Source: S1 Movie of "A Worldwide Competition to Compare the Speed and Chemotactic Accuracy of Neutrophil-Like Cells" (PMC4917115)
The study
The authors ran a race in which laboratories submitted Dictyostelium or neutrophil-like HL60 cells, modified to migrate better, to be filmed in microfluidic mazes containing a chemoattractant gradient.

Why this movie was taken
It shows one entry, Team 12: Dictyostelium discoideum overexpressing Ric8, a non-receptor GEF for Gα2, intended to enhance gradient sensing. Another movie shows wild-type controls. Cells were developed for 5 h and labelled with CellTracker Green, shown in false red over grey brightfield. They are loaded at the left and can enter through four parallel channels; four 220 µm channels at the right lead to the chemoattractant reservoir (100 nM cAMP). Maze channels are 5 µm wide and 10 µm high. The buffer contains 3 mM caffeine to prevent cell-cell signalling; 22 °C. One frame about every 4 min for 3 h; the clock, 00:00 to 03:00, appears to be hours:minutes, although the caption says minutes. Scale bar 100 µm.

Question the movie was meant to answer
How do these cells move through a branching maze with a chemoattractant source at one end, and which paths do they take, and how fast?

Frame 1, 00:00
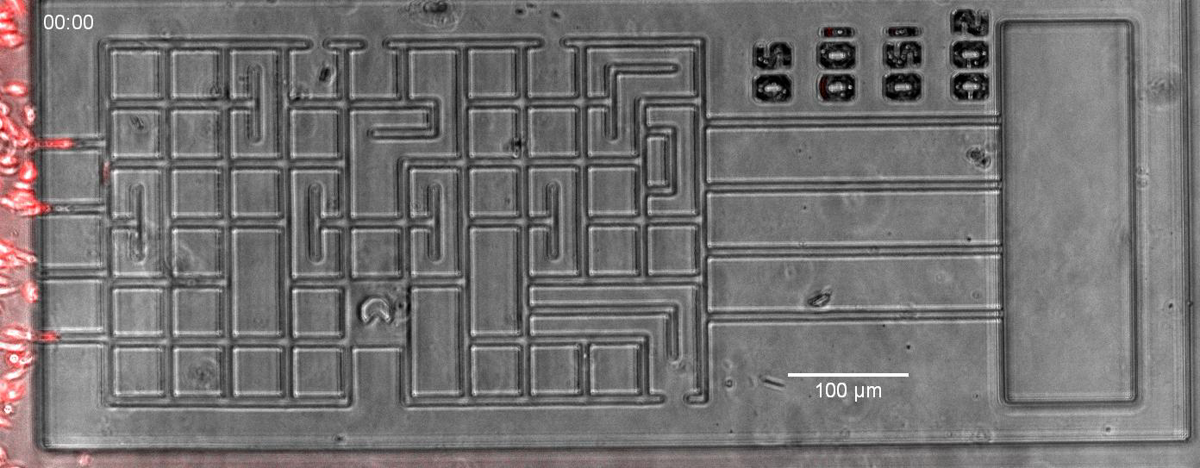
Dictyostelium cells starved for 5 h have switched from feeding to aggregation and normally find one another by chemotaxis to cAMP. From other work, cAMP binds the receptor cAR1, which activates the G protein Gα2βγ. Ras and PI3K signalling then biases actin polymerisation toward the up-gradient side, while myosin II contracts the rear. Ric8 recharges freed Gα2 with GTP, so its overexpression should keep more Gα2 active and perhaps sharpen sensing in shallow gradients. Caffeine suppresses the cells' own cAMP relay, leaving the reservoir as the intended attractant source. Cells can still degrade cAMP with phosphodiesterases, so they may reshape the gradient as they go. The maze asks whether they choose through-routes over dead ends, and how fast they travel.

At the start, the population is still massed in the loading channel, but it is already polarised and motile: many CellTracker-labelled cells are elongated, and several point toward the maze. Leading cells have squeezed into the first, second and fourth entrances, counting from the top, while the third looks empty. One faintly labelled cell, probably an early entrant, lies in the first cross-corridor. Beyond it I see no clearly labelled cells in the maze or exit channels. Entry has begun, but one frame cannot show direction or speed.

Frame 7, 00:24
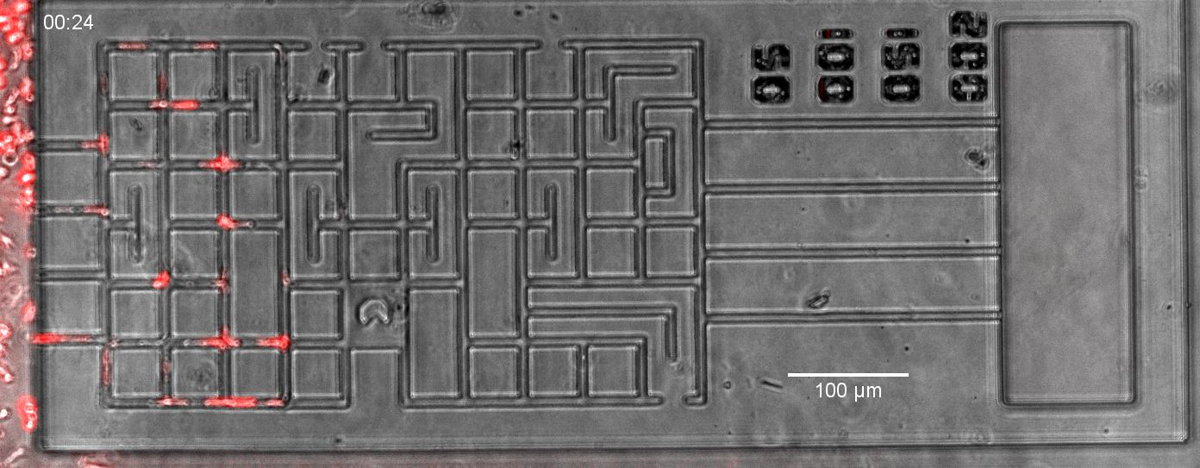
The Ric8 cells are migrating persistently away from the loading channel but dividing among the maze's branches, rather than following a single route. All four entrances have now been used, the third by 00:04. Cells turn up and down the first cross-corridor as well as going straight, and some reach the top and bottom perimeter corridors. The brightly labelled leaders are at the fourth cross-corridor, but one barely labelled cell is already ahead of them in the fifth. If the lower bright leader is one cell throughout, it averaged about 8 µm/min: nearly 12 until 00:12, then about 5.

At junctions, several cells widen into T or cross shapes, which suggests competing actin-driven protrusions in different arms before one wins. That could contribute to the slowing. No labelled cell is evident in the blind slot near the entrances.

Cells left in the loading channel look rounder and less aligned. Perhaps leaders are degrading cAMP and weakening the cue behind them, but cAMP is not imaged, and the most motile cells may simply have left first.

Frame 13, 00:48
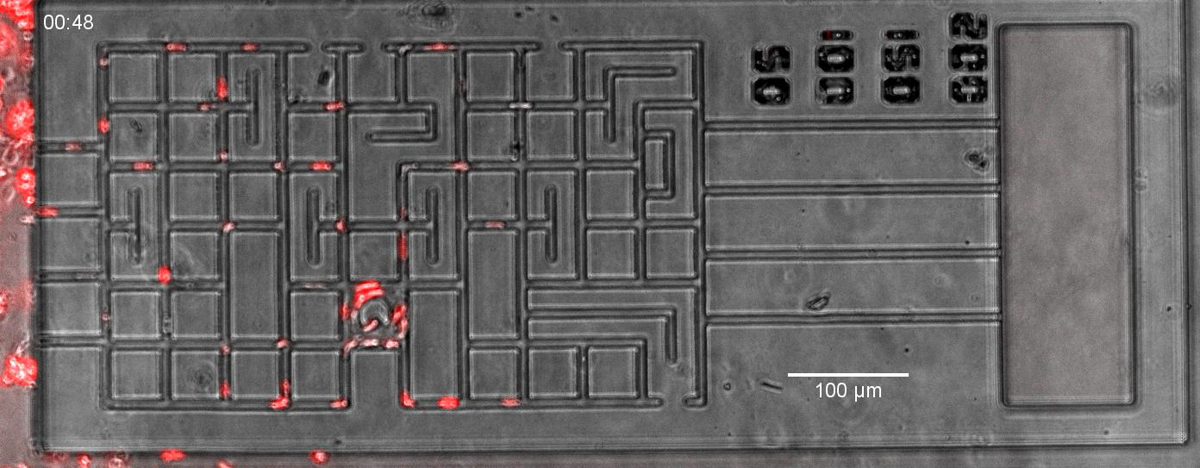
The Ric8 cells are still advancing, but many have been diverted into a local cluster. The brightly labelled front has gained about 180 µm toward the reservoir, roughly 8 µm/min net if cell identity is ignored, so the earlier slowing did not hold for the front as a whole. The barely labelled front-runner took a winding upper route and is now only about level with it. Leaders are spread over several routes, and the exit channels remain empty.

Cells began entering the open chamber around the C-shaped pillar by 00:28, and about ten now encircle it, some side by side or end to end. One was already leaving by the lower right corridor at 00:36, and at least three now line that corridor and the bottom perimeter beyond, so it is not a sealed trap. The wide space may let cells turn and circle, or cells may attract one another through residual cAMP relay or contact-following; the frames cannot separate these.

Loading-channel cells have gathered into clumps and few are entering. This resembles early aggregation, suggesting that caffeine may not fully block signalling, though adhesion alone could suffice. It weakens my earlier idea that cue loss alone explained their rounding. One cell has stayed at its early junction throughout, so responses vary.

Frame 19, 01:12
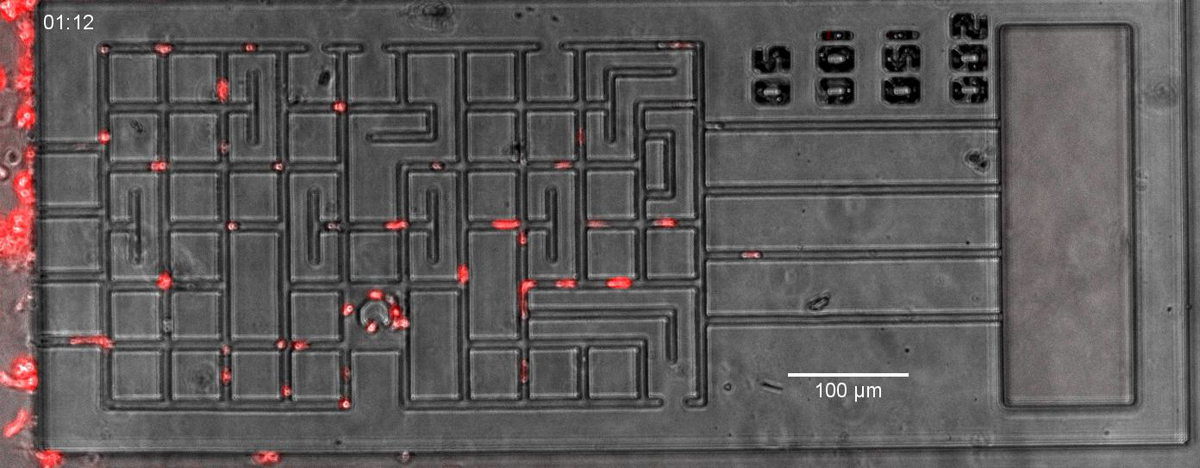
The Ric8 cells at the front have solved the maze: the first labelled cell entered the third exit channel around 01:08 and was about 40 µm inside by 01:12. If it is the leader seen at 00:56, it averaged about 10 µm/min through the last corridor and turns, with no lasting stall. A barely labelled cell, apparently the early front-runner, reached the first exit channel by way of the top perimeter and is just inside it at 01:12, so two quite different routes work almost equally well.

Behind them, cells share routes. Several left the C-shaped chamber by its upper-right corner and moved on in loose file, so that chamber delays cells more than it traps them. Others from the bottom perimeter turned up into the corridor the leader used. A shared gradient would produce such files, as would contact-following or cAMP relay that escapes caffeine; the frames cannot separate these.

Meanwhile about six or seven cells remain around the pillar, and many near the entrances are compact and barely move. These may sense a weak local gradient, or be less responsive. Loading-channel cells remain clustered along the wall, but elongated cells are again entering the fourth channel, so recruitment has not ended.

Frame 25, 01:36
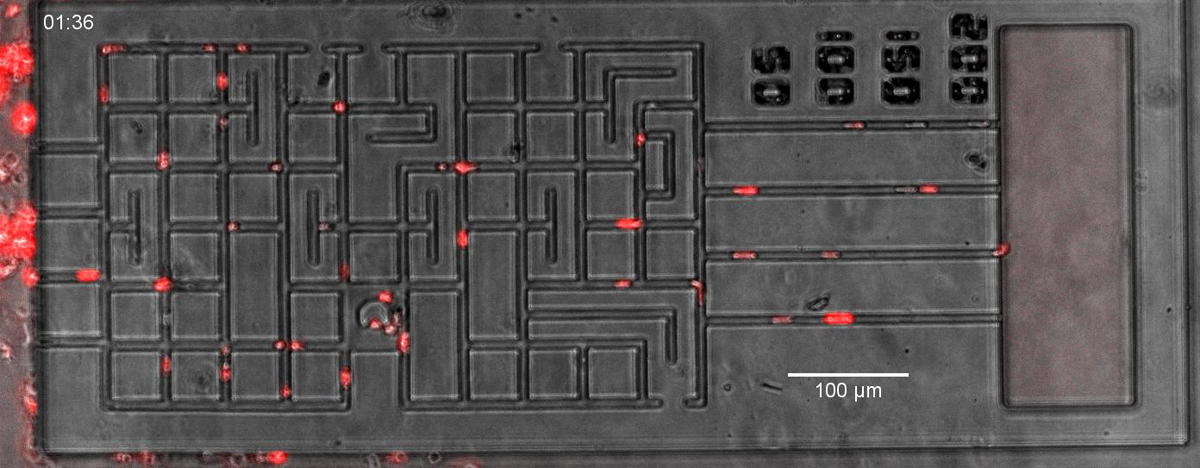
The Ric8 cells now make their final run: all four exit channels are in use, and the third-channel leader reached the reservoir mouth at 01:36, where it bends round the corner. It covered about 210 µm in 24 min, near 9 µm/min. Others managed roughly 10 in the second channel and up to 13 in the fourth. With no side branches, one front probably dominates, and adaptation may keep sensing effective as cAMP rises. Without controls here, this cannot be credited to Ric8.

Very weakly labelled cells lead in the first channel. The foremost was only just inside that channel at 01:12, kept much the same pace, about 9 µm/min, and is now about 15 µm short of the reservoir, so bright and faint front-runners arrive almost together.

Near the entrances, guidance looks much weaker. Several compact cells hardly moved. One faint cell backed down the first entrance and had left it by 01:32, and cells in the fourth entrance at 01:28 had mostly gone by 01:32, one into the second cross-corridor. Signals from the clumped cells may draw some back, or they may simply lack a clear gradient. Even so, a new cell entered the third entrance by 01:36, while about five remain around the C-shaped pillar.

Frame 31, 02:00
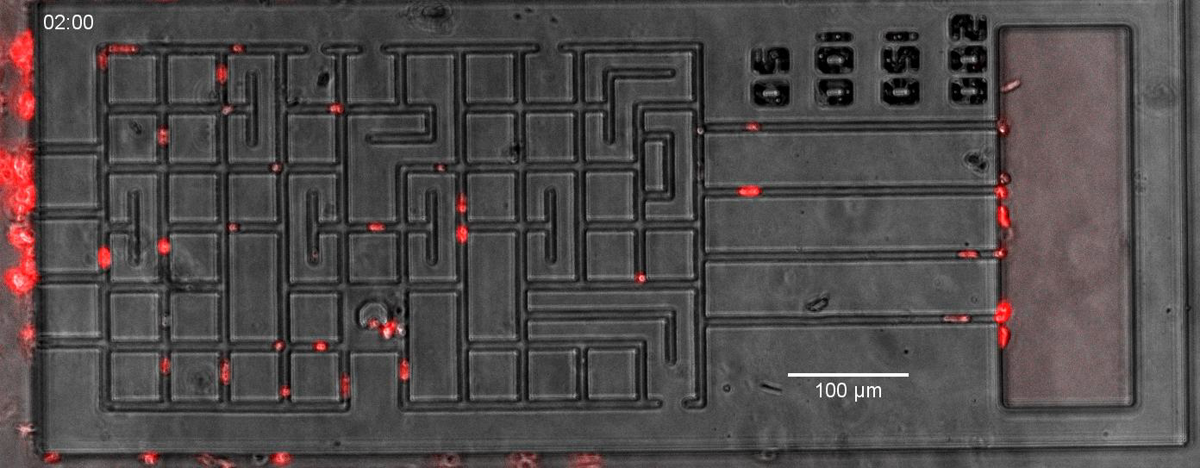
The Ric8 cells have crossed in numbers, and at the reservoir their directed run ends. All four channels have now delivered cells, yet arrivals stay beside the mouths or creep along the near wall. The first-channel leader moved only about 30 µm sideways and then stayed almost still. Nearly uniform cAMP there would remove a direction to follow, though wall adhesion could also hold them.

Travel remained fast: one second-channel cell averaged about 13 µm/min, with a burst near 19. Two later entrants in the first and second channels manage only about 4–7. Cells at the mouths may be degrading cAMP and flattening the gradient, but two cells cannot establish that.

Upstream, the maze is not refilling. A cell entered the second entrance by 01:40, reached the first junction, then backed out by 02:00; the recent third-entrance recruit turned aside and stalled. One weakly labelled cell, until now waiting in the stub of a blind slot at the fourth cross-corridor, moved into the slot and reached its closed end. These support weak guidance there, or competing signals from the persistent loading-channel clumps. About five pillar cells have drawn into a tighter group, again consistent with local attraction or adhesion.

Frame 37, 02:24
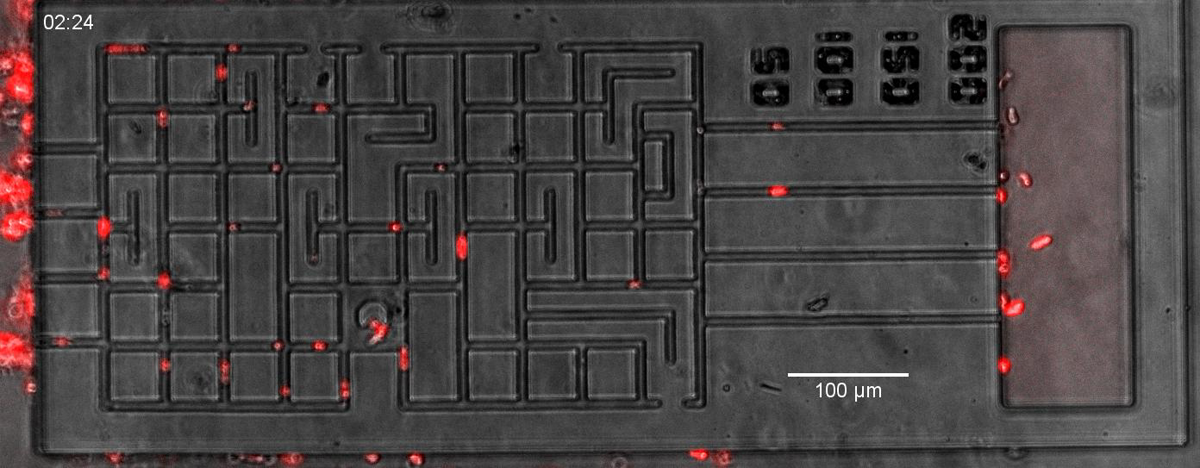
The Ric8 cells can still crawl, but directed transit through the exit channels has nearly stopped. The trailing cells in the third and fourth channels reached their mouths by about 02:08, and none replaced them. The second-channel cell slowed from about 5 to 1 µm/min. The first-channel cell advanced until about 02:08, then backed up by about 17 µm. Earlier cells covered these same stretches at roughly 7–13 µm/min. A reversal in a straight, unbranched channel strengthens the idea that the gradient has flattened, through diffusion or phosphodiesterase from cells at the mouths, though declining responsiveness remains possible.

General exhaustion is unlikely: two cells left the reservoir wall from about 02:08, one crawling at roughly 5 µm/min, largely parallel to it. Wall adhesion therefore does not hold every arrival, as I had suggested it might.

Upstream, fresh cells occupy three entrances by 02:24, so recruitment has resumed; one has reached the first junction. Nearby, a bright cell moved up the first cross-corridor, bulged toward the blind slot, drew level with its opening and came back, which suggests exploration without strong guidance. The pillar group remains clumped.

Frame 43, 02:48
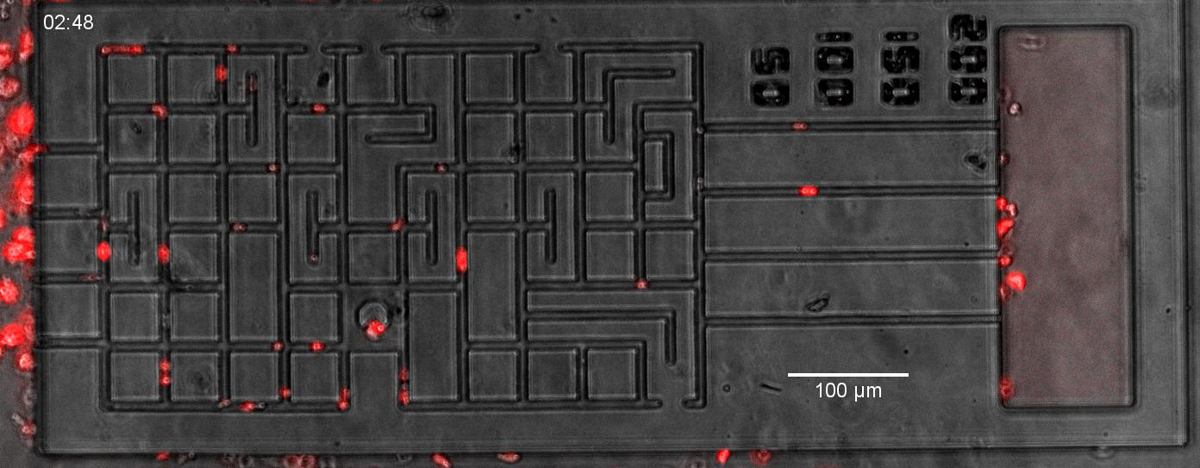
The Ric8 cells now split into fast newcomers and settled residents, so motility persists even where progress has failed. A weakly labelled cell at the third-entrance junction ran down the first cross-corridor, along the bottom perimeter and up into the second cross-corridor; if it is one cell throughout, it covered about 170 µm at 8–9 µm/min. It met a compact resident there at 02:44 and stopped beside it. Another newcomer crossed most of the third entrance in about 4 min. A faint cell from the second entrance turned up the first cross-corridor, then apparently reversed, while older residents nearby shuttled 10–20 µm, consistent with protrusion without a stable direction. Another faint cell, slowly working along the stub of a blind slot near the top perimeter, entered the slot's upper arm by 02:32 and stayed.

In the exits, the first-channel cell backed up about 15 µm more, until 02:32, before advancing at roughly 2 µm/min; the second-channel cell crept at 1. This reversal fits a weak gradient better than a simple physical blockage.

In the reservoir, two roaming cells met and rejoined others at the wall by about 02:40. Mutual attraction or contact adhesion could explain this, but a weak cell crawling along the far top edge shows that not all gather.

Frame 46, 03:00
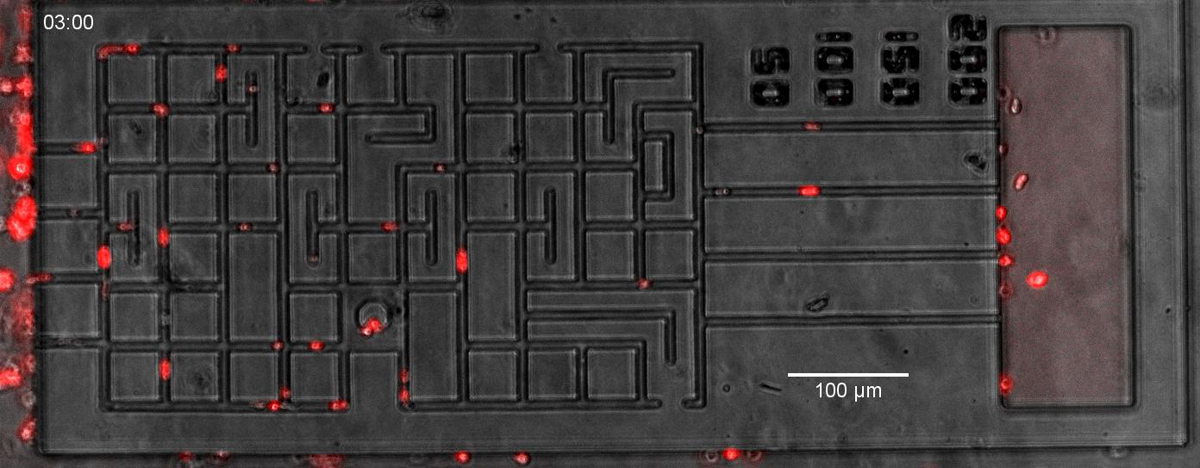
The Ric8 cells end the race still entering the maze, but with little agreement on direction. All four entrances hold cells at 03:00. The first-entrance recruit crossed at about 6, then 4 µm/min, and nearly stopped at the junction. A faint cell has turned into the blind slot near the entrances, and another at the third-entrance junction apparently probed upward, met a bright resident, then went down. These choices suggest weak guidance, perhaps with contact deflecting some cells.

Ahead, the first two exit-channel residents barely advance, yet a weakly labelled cell has begun entering the second channel behind them, so some cells still make progress.

In the reservoir, two cells left the wall group at about 2–3 µm/min, which weakens my suggestion of mutual attraction there; nearly uniform cAMP with loose adhesion fits better.

Overall, leaders needed about 70 min to reach the exit channels and about 96 min or more to reach the reservoir, by several routes and often near 10 µm/min, while many others stalled. Ric8's contribution requires the wild-type comparison.

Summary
Starved Dictyostelium normally crawl up cAMP: cAR1 activates Gα2βγ, Ras and PI3K bias actin growth up-gradient, and myosin II contracts the rear. Ric8 recharges Gα2 and may sharpen sensing [PMC4859573]; none of these molecules is imaged here. Polarised cells were entering by 00:00, used all four entrances by 00:24, and spread through several branches. From 00:28 many were delayed around the C-shaped pillar, while leaders continued at about 8–10 µm/min. The first brightly labelled cell entered the third exit channel around 01:08 and reached the reservoir mouth at 01:36; a barely labelled front-runner was just inside the first channel at 01:12 and reached its mouth by 01:40. All four channels had delivered cells by 02:00. Arrivals then lingered or roamed, as expected if cAMP there is nearly uniform. By 02:24 one remaining exit-channel cell had slowed to about 1 µm/min and the other was backing up, and many upstream cells stalled or reversed. Newcomers still entered at 03:00, so motility outlasted coordinated guidance, probably because the gradient had weakened.

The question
The movie answers this partly. Ric8 cells do not follow one route: they divide among central corridors, the perimeter and the pillar chamber (00:48), then use all four exit channels (01:36). Leaders reached the exit channels in about 70 min and the reservoir from 96 min, often near 10 µm/min, with a burst near 19. The leaders tracked avoided the blind slots; only slow, weakly labelled cells were seen to go into them (three, from about 01:40). Many others never crossed, and at 02:24 and 03:00 several occupy nearly the same junctions as at 01:36. Early progress toward the reservoir fits chemotaxis, but cAMP is not visible, so guidance by contact or confinement remains possible. Four-minute sampling and faint labelling make individual tracks, shortest-path choices and exact speeds uncertain. In the wild-type movie the first cell reached the reservoir about 20 min later (01:56) and only three had by 03:00, yet the fastest ran its exit channel at a similar 14–17 µm/min for much of its length. With one movie each and loading that cannot be matched, a Ric8 benefit is suggested, not shown.

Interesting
1. Late cells crept or reversed in exit channels where leaders had run fast. Phosphodiesterase from earlier cells, or diffusion, may have flattened the gradient; modelling suggests even single cells can alter their local cAMP [PMC4992739]. Late wild-type cells also crept or stalled there with only two or three cells at the mouths, so neither Ric8 nor a crowd of arrivals is needed. The slowing is clear; its cause is a moderate-confidence guess. Test: image a tracer dye, use a non-degradable analogue such as Sp-cAMPS, or refresh the reservoir and see whether cells recover.

2. Cells clumped in the loading channel and around the pillar despite caffeine. Wild-type cells also gather round the pillar, so this is not special to Ric8. Residual cAMP relay, adhesion or simple trapping could explain it. The clumping is clear; relay is a low-confidence guess. Test: image a cAMP FRET reporter, and compare relay-deficient acaA-null cells and adhesion mutants.

3. Some very weakly labelled cells were front-runners or fast newcomers, one of them ahead of every bright cell at 00:24, while some bright ones stalled; but faint cells also ended in blind slots. Dye load, cell size or developmental state might affect motility. Confidence is low because few were tracked and faint cells are easily lost. Test: track unlabelled cells, vary the dye dose, and add a cAR1 or developmental reporter.

